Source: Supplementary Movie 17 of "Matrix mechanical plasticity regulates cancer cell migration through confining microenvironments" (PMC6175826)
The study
The authors embed human breast cancer cells in 3D hydrogels made of alginate and reconstituted basement membrane matrix. The gels have nanometre-scale pores and similar stiffness but differ in mechanical plasticity (how much deformation stays after a force). They film the cells and test drugs against force-generating pathways.

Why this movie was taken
It is one of a set of close-ups comparing vehicle with inhibitors in the high plasticity gel. Here MDA-MB-231 cells stably expressing RFP-LifeAct (red, labels F-actin) are in medium with serum, EGF and the F-actin inhibitor latrunculin-a (2.5 µM). Single panel: a 3D rendering of a confocal stack spanning 40 µm in depth, with a grid overlay. The cells' centroids were tracked by software; the white marks are probably these tracks, but this is not stated. One frame every 20 min for 16 h; the clock is printed at lower right. Scale bar 30 µm.

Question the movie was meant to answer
Do cells in this gel change position over time when F-actin is inhibited, and if so how far?

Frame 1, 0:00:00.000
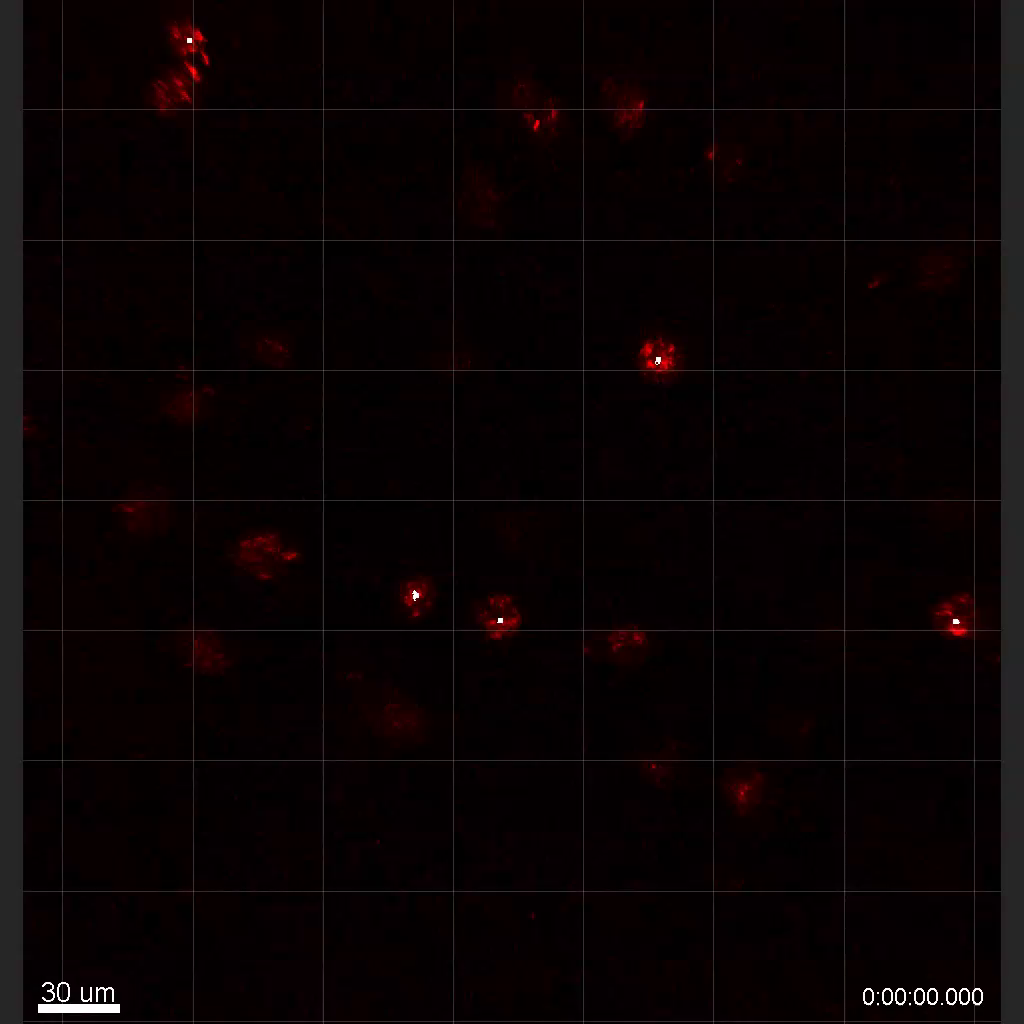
These MDA-MB-231 breast cancer cells sit inside an alginate–basement membrane gel whose pores are nanometres wide, far too small for a cell body. Mammalian proteases do not cut alginate, so a cell that wants to move must probably push the matrix open. In a highly plastic gel, that opening can persist after the force ends. The force would normally come from actin polymerising against the membrane in protrusions and from myosin pulling on actin filaments, with serum and EGF encouraging both. Latrunculin-a binds actin monomers and keeps them from joining filaments, so existing filaments are lost as they turn over. The experiment asks whether cells can still travel without that machinery.

At the start, the brightest cells are compact and roughly round, about 15 µm across, with LifeAct in scattered clumps instead of a continuous cortical rim or an actin-rich leading protrusion. In the study's vehicle movie of the same gel, many cells begin with a continuous actin rim and protrusions, so the drug had probably acted here before imaging began. A few cells are less regular: a neighbouring pair has short, streak-like actin, and one faint cell has LifeAct lying more than a cell radius beyond its body, perhaps an older process. Fainter cells may express less LifeAct or lie deeper. One frame cannot show movement; the compact white marks probably give starting positions.

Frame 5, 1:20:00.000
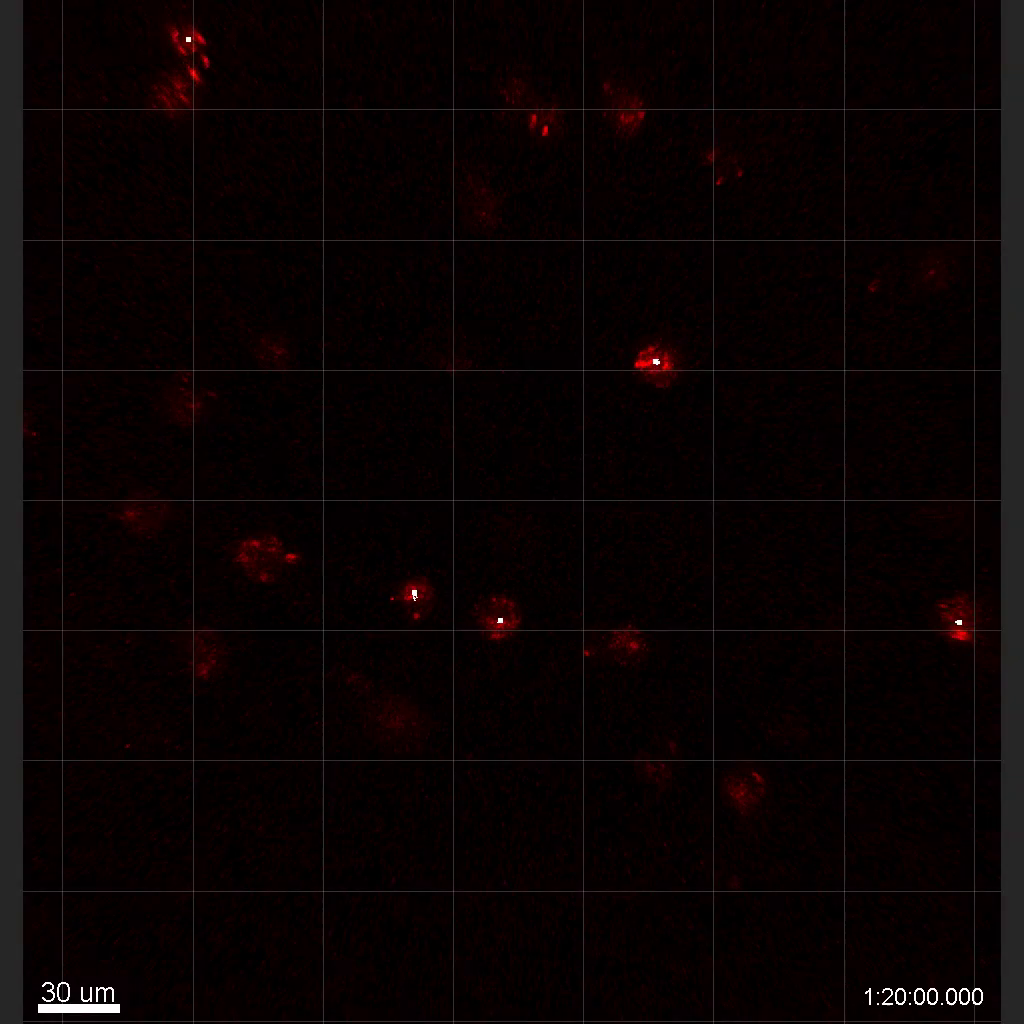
The cells stay where they were, although the actin inside them is not frozen. Over 80 minutes, the tracked centroids shift by about 1–1.5 µm, a small fraction of the roughly 15 µm cell diameter, and no cell grows a new sustained protrusion or elongates. In the isolated bright cell, LifeAct clumps stay within one half of the cell, change arrangement from one 20-minute frame to the next and form a larger patch on one flank by 1:20, while the dimmer cell body stays put. The brightest actin therefore moves more than the cell does. In other cultured cells, latrunculin-a leaves mobile actin nodes linked by myosin II filaments (PMC5070803), and something similar could explain these clumps. Aggregates drifting or merging, or the cell rotating slightly in its pocket, remain possible. In any case, the rearrangement does not push the cell through the matrix.

The short streaks in the neighbouring pair largely persist, so some actin structures outlast this interval, perhaps because stable filaments lose subunits slowly. The result so far fits cells lacking the force to open the gel, but 80 minutes is short and slow migration could still emerge.

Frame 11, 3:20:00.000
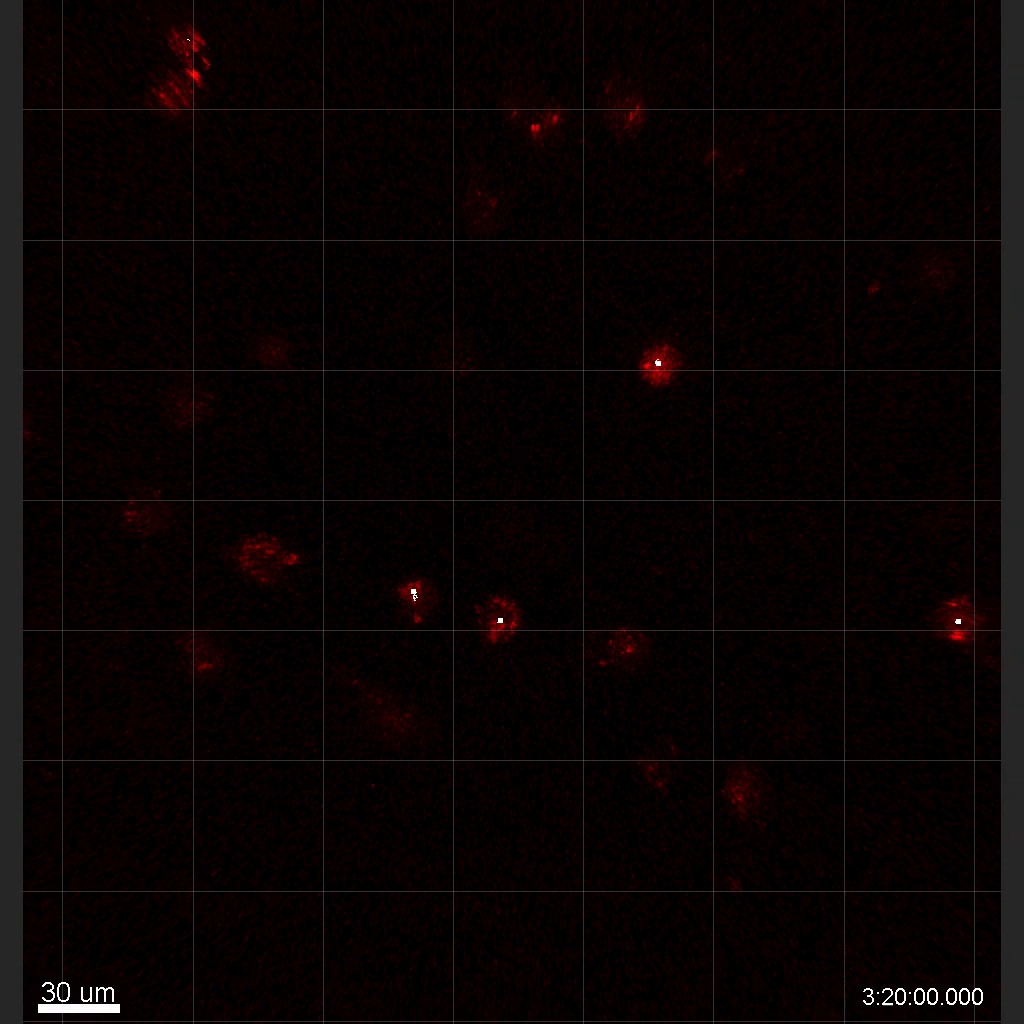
The cells remain confined to their original pockets more than three hours in. Over these two hours the cells that can still be followed shift by about 1 µm, with no new sustained protrusion or lengthening, so slow migration has not emerged. The upper cell of the neighbouring pair carries a position mark only until 2:20; afterwards just a tiny path remains there, but the cell itself is still in place. These near-fixed positions fit cells that cannot generate enough force to widen the plastic gel, although without the vehicle movie the frames alone cannot assign this to the drug.

Inside the cells, some actin structures are less stable than others. The isolated bright cell's coarse LifeAct clumps break up from about 3:00 into a finer, more even grain while its total signal stays the same, so the clumps are dispersing rather than fading. In the neighbouring pair, the upper cell's streaks have weakened while the lower cell's parallel streaks persist, and the cell at the far side keeps a dense patch on one flank. Continued filament loss could explain the weakening, but bleaching or a small change in depth could too.

A LifeAct speck near one dim cell, about 14 µm from its centre for most of this time, is found at 3:20 near the cell's lower flank instead, about 10 µm from its centre. The cell does not move with it.

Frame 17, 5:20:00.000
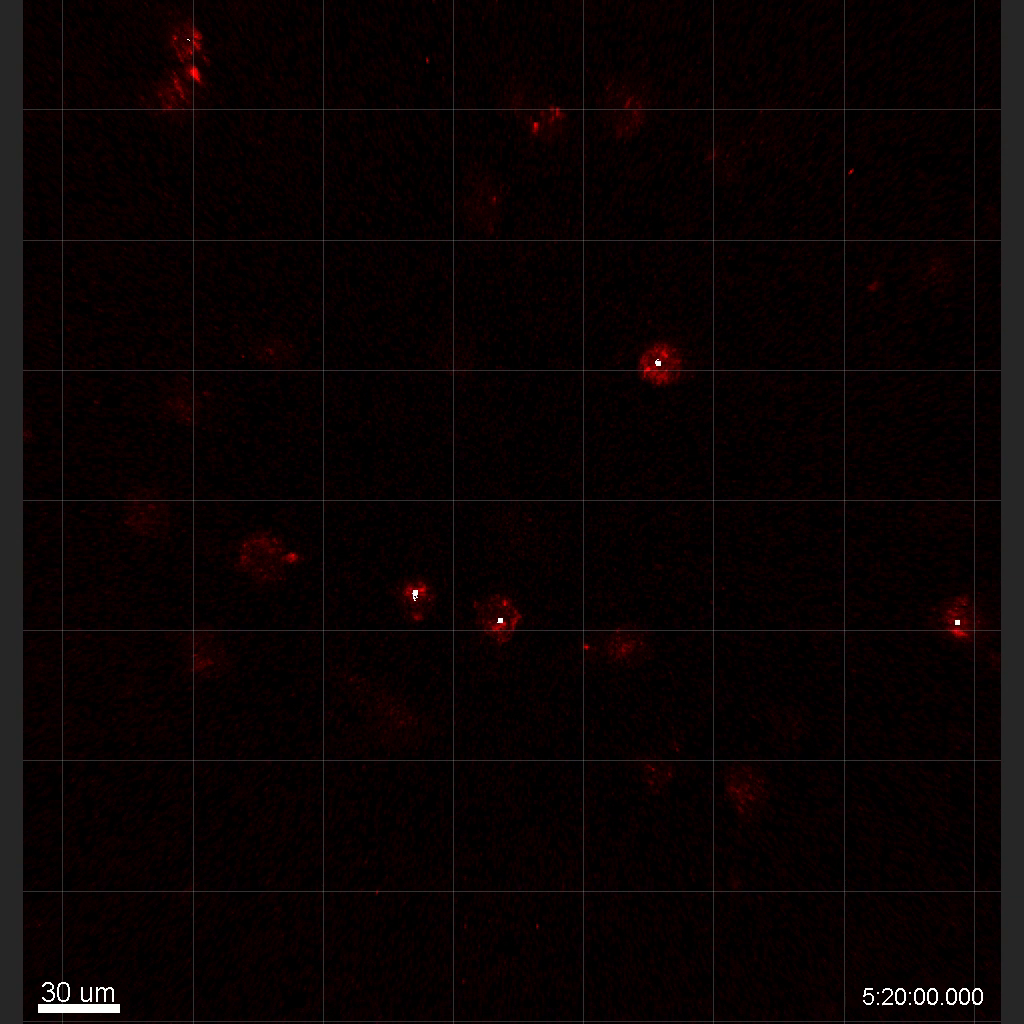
The cells are still held in their pockets after more than five hours, while some of their remaining actin structures are lost. The tracked cells again shift by about 1 µm or less over two hours, and no cell body lengthens. In the neighbouring pair, a streak along the outer side of the upper cell fades to roughly half its earlier brightness by 5:00, and the lower cell goes from several parallel streaks to one clear streak. The dense focus between the two cells stays as bright as before. The far-side cell's flank patch also weakens late in the interval. The isolated cell keeps its total signal, so uniform bleaching alone is an unlikely cause. Slow filament loss is plausible, but changes in depth could contribute. That cell's LifeAct stays finer grained than at the start, with only a few small foci, so dispersal of its large clumps has lasted two hours.

The LifeAct speck beside one dim cell is found at 3:40 about 11 µm from where it lay 20 minutes earlier, then settles within a few micrometres of its original place. Gel pores of nanometres would hold loose material still, so such a jump suggests a speck free inside the cell's fluid-filled pocket, or one on a thin extension or bleb too faint to see. No visible link joins it to the cell, and the cell does not follow it.

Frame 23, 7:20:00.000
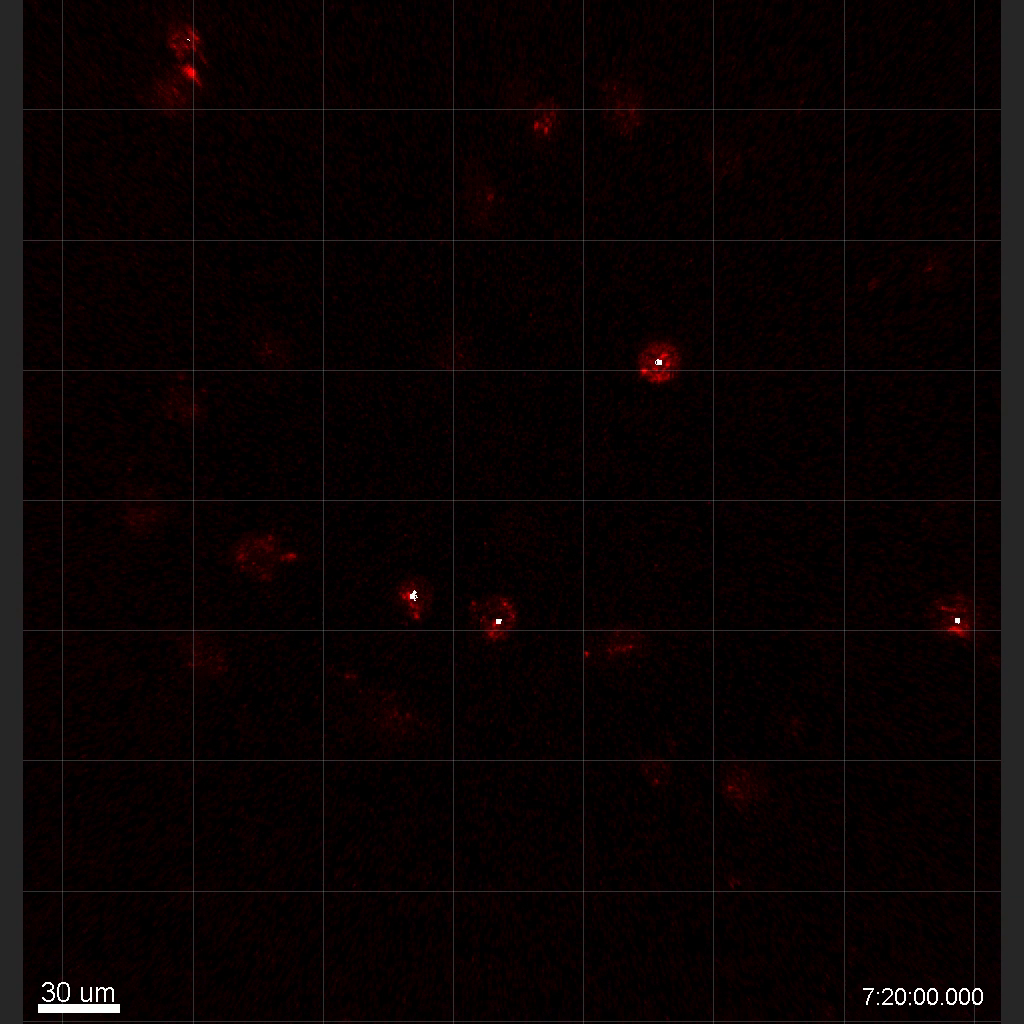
The cells stay confined past seven hours while their residual actin is rearranged and, in places, lost. Three of the four cells still being tracked shift by about 1 µm or less over these two hours. The smallest one's measured centroid swings about 3 µm by 6:20 and then partly returns, as its LifeAct moves from one side of the cell toward the other. The cell keeps its place, so this is actin redistribution read out as movement, not migration. One unmarked cell keeps separate LifeAct foci until about 7:00, then shows them closer together at 7:20. Aggregates could be approaching one another, perhaps through remaining myosin activity, or the cell could be turning in its pocket; it does not travel.

The far-side cell again has strong actin on its flank at times, plus a streak on the opposite side, so the weakening noted earlier was not a steady loss. In the neighbouring pair, the lower cell still shows a clear streak near 6:00, which has blurred into diffuse signal by 7:20, while the focus between the cells persists, so stability varies among structures. A dim cell keeps an actin-bright knob at its edge throughout, but the knob neither lengthens steadily nor pulls the body along. That fits a stable aggregate or small bleb better than a working protrusion.

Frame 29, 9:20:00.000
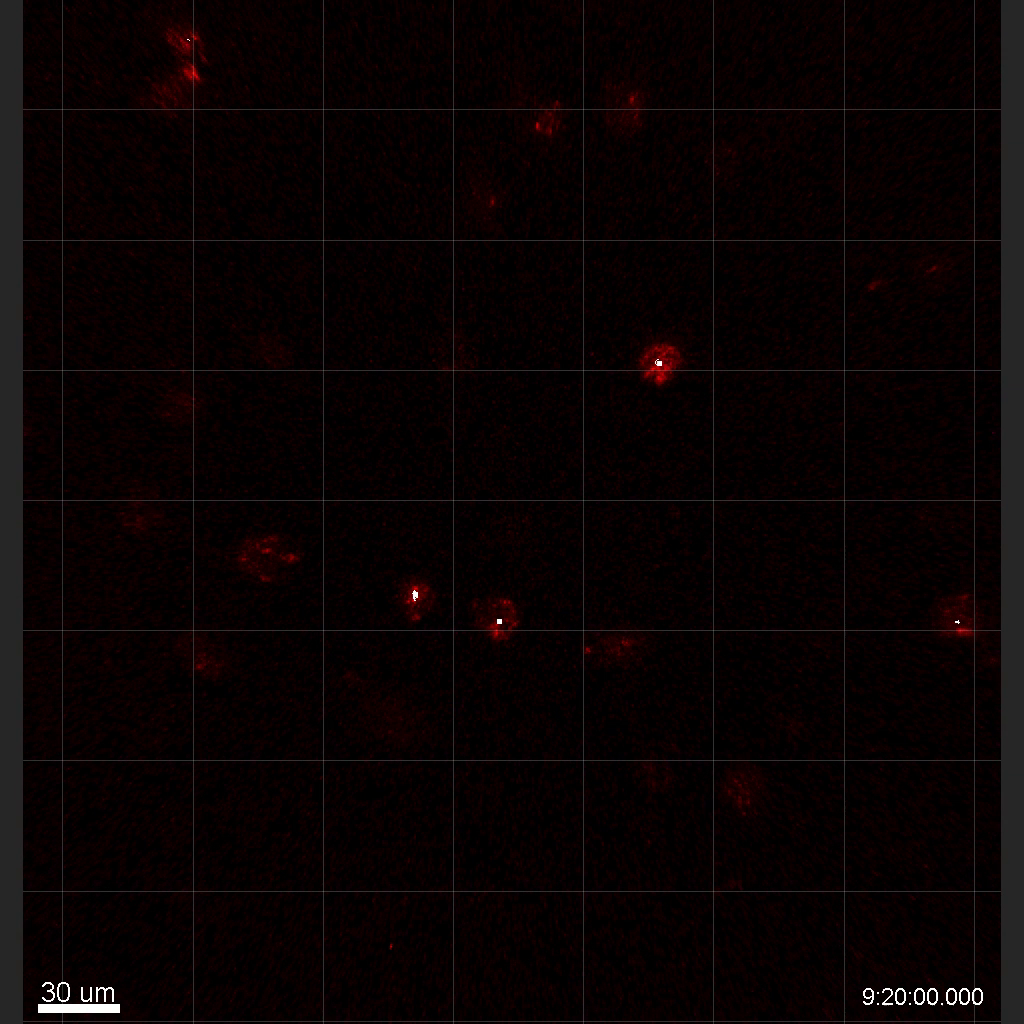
The cells remain trapped past nine hours, and their actin keeps changing without producing travel. The cells still tracked shift by about 1 µm in two hours, and no cell body elongates. The far-side cell loses its position mark from 8:00 as its signal falls toward half, but it can still be seen in place. With both the drug and the plastic gel present throughout, this persistence suggests that a matrix able to hold an opening is not enough: the cell must also generate the force to make one. The vehicle movie is still needed to test that.

The unmarked cell's LifeAct foci, gathered at 7:20, are separate again by 8:00 and remain as small foci and short streaks, so the gathering was brief and reversible, through aggregate turnover, drift or cell rotation. In the neighbouring pair, the lower cell's streak returns between 7:40 and 8:20 before fading again, so its blurring was not a single clean loss. The far-side cell keeps actin on one flank but has largely lost the opposite streak. The dim cell's edge knob persists for another two hours without advancing, which further argues against a working protrusion. Several faint cells dim and partly recover between frames, so their weaker signal now is not secure evidence of further filament loss.

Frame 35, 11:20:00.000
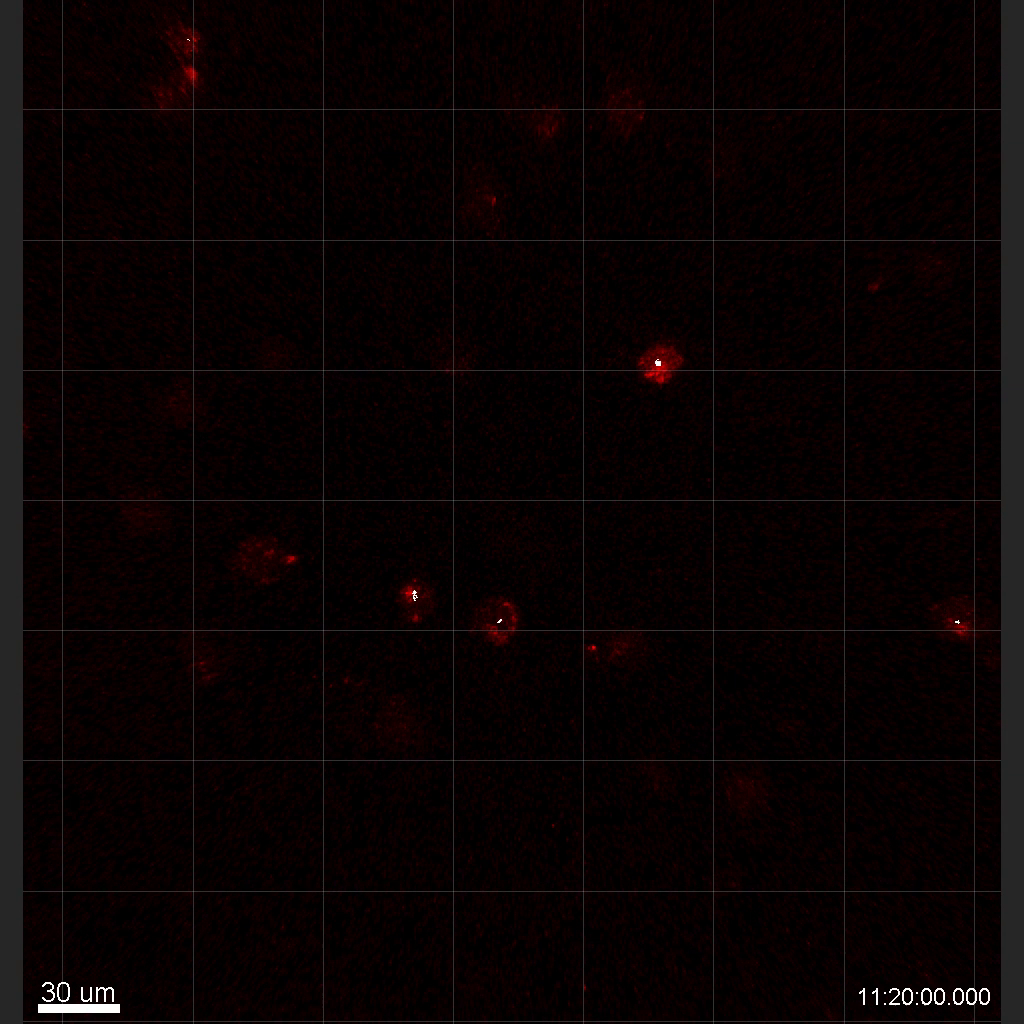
The cells are still trapped after eleven hours, and their residual actin persists in patches without assembling into anything that moves them. The better-lit cells shift by about 1 µm or less, judged from their LifeAct, because the position marks have now gone from all but the isolated cell. The bare paths left on the others record jitter from earlier hours, without a heading.

In the dim cell with the edge knob, the scattered LifeAct foci fade toward diffuse signal while the knob stays bright and fixed. Selective fading hints that the knob's actin turns over more slowly or is an aggregate, though a small rotation could also hide the foci. One marked cell increasingly shows LifeAct as a broken ring around a darker centre, probably cortical remnants around the nucleus. The ring neither pushes outward nor deforms the cell. The focus between the neighbouring pair also endures.

The isolated speck lies roughly 2 µm closer to its nearby cell than two hours ago, and the cell does not visibly extend to meet it. Given its earlier jump, this fits a speck loose in the pocket, or on a faint, passive extension, better than an advancing protrusion tip.

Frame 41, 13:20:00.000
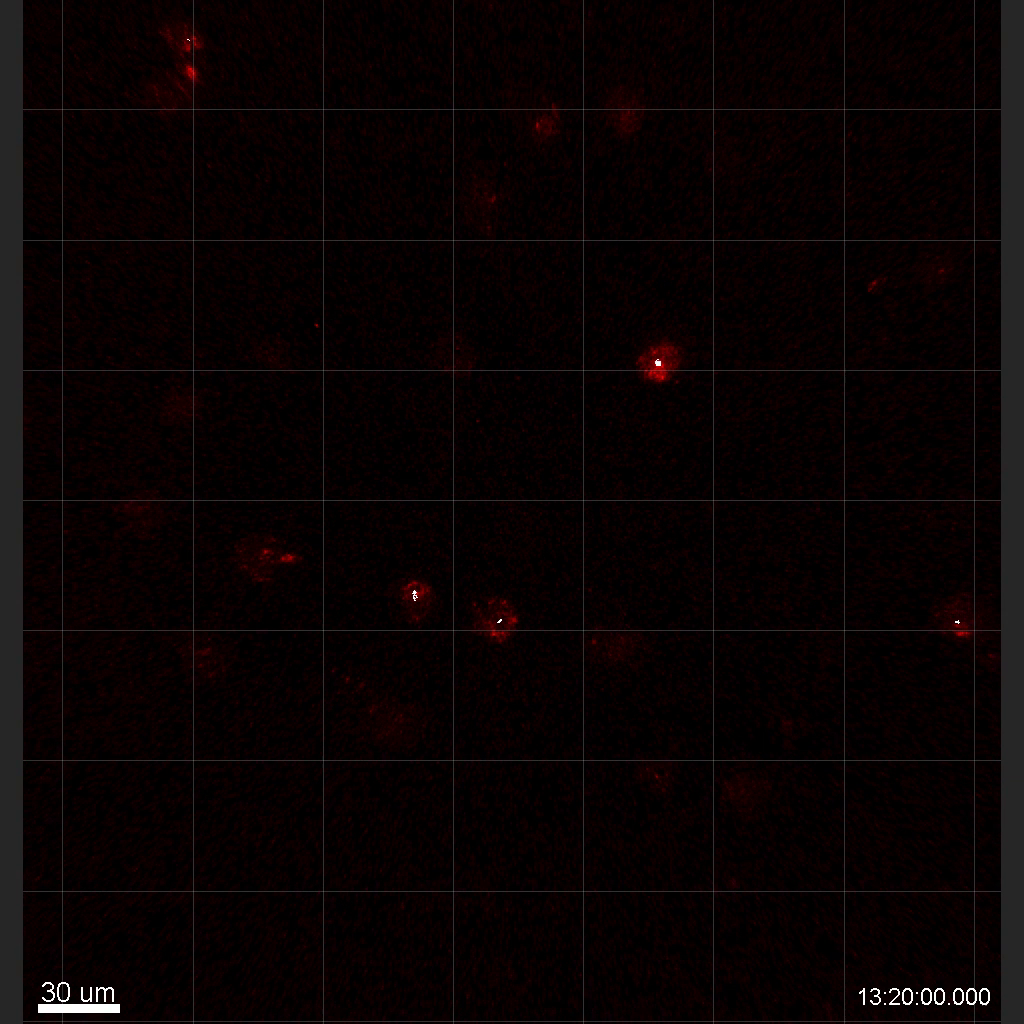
The cells remain immobile past thirteen hours, still rearranging leftover actin without turning it into movement. The better-lit cells shift by no more than about 1.5 µm. In the smallest of them, LifeAct gathers on one flank around 12:40 to 13:00, then spreads into a partial ring by 13:20, so even a one-sided accumulation neither lasts nor starts a protrusion. The broken ring in its neighbour and the focus between the paired cells persist.

The speck near the dim cell changes place again: at 12:00 it lies at the cell's lower flank, about 9 µm from its position 20 minutes before, stays there while dimming until 13:00, then is back on its earlier side at 13:20. It swings around one flank instead of advancing outward, so it is not acting as a leading tip. The edge knob now lines up with a second focus inside its cell, but its outer end barely advances.

Another faint cell has a row of LifeAct puncta running roughly 20 µm outward, present on and off since the first frame and sharper here. These could be remnants in a thin process laid down before the drug acted, or material left in the gel; the row grows no longer and the cell body does not follow it.

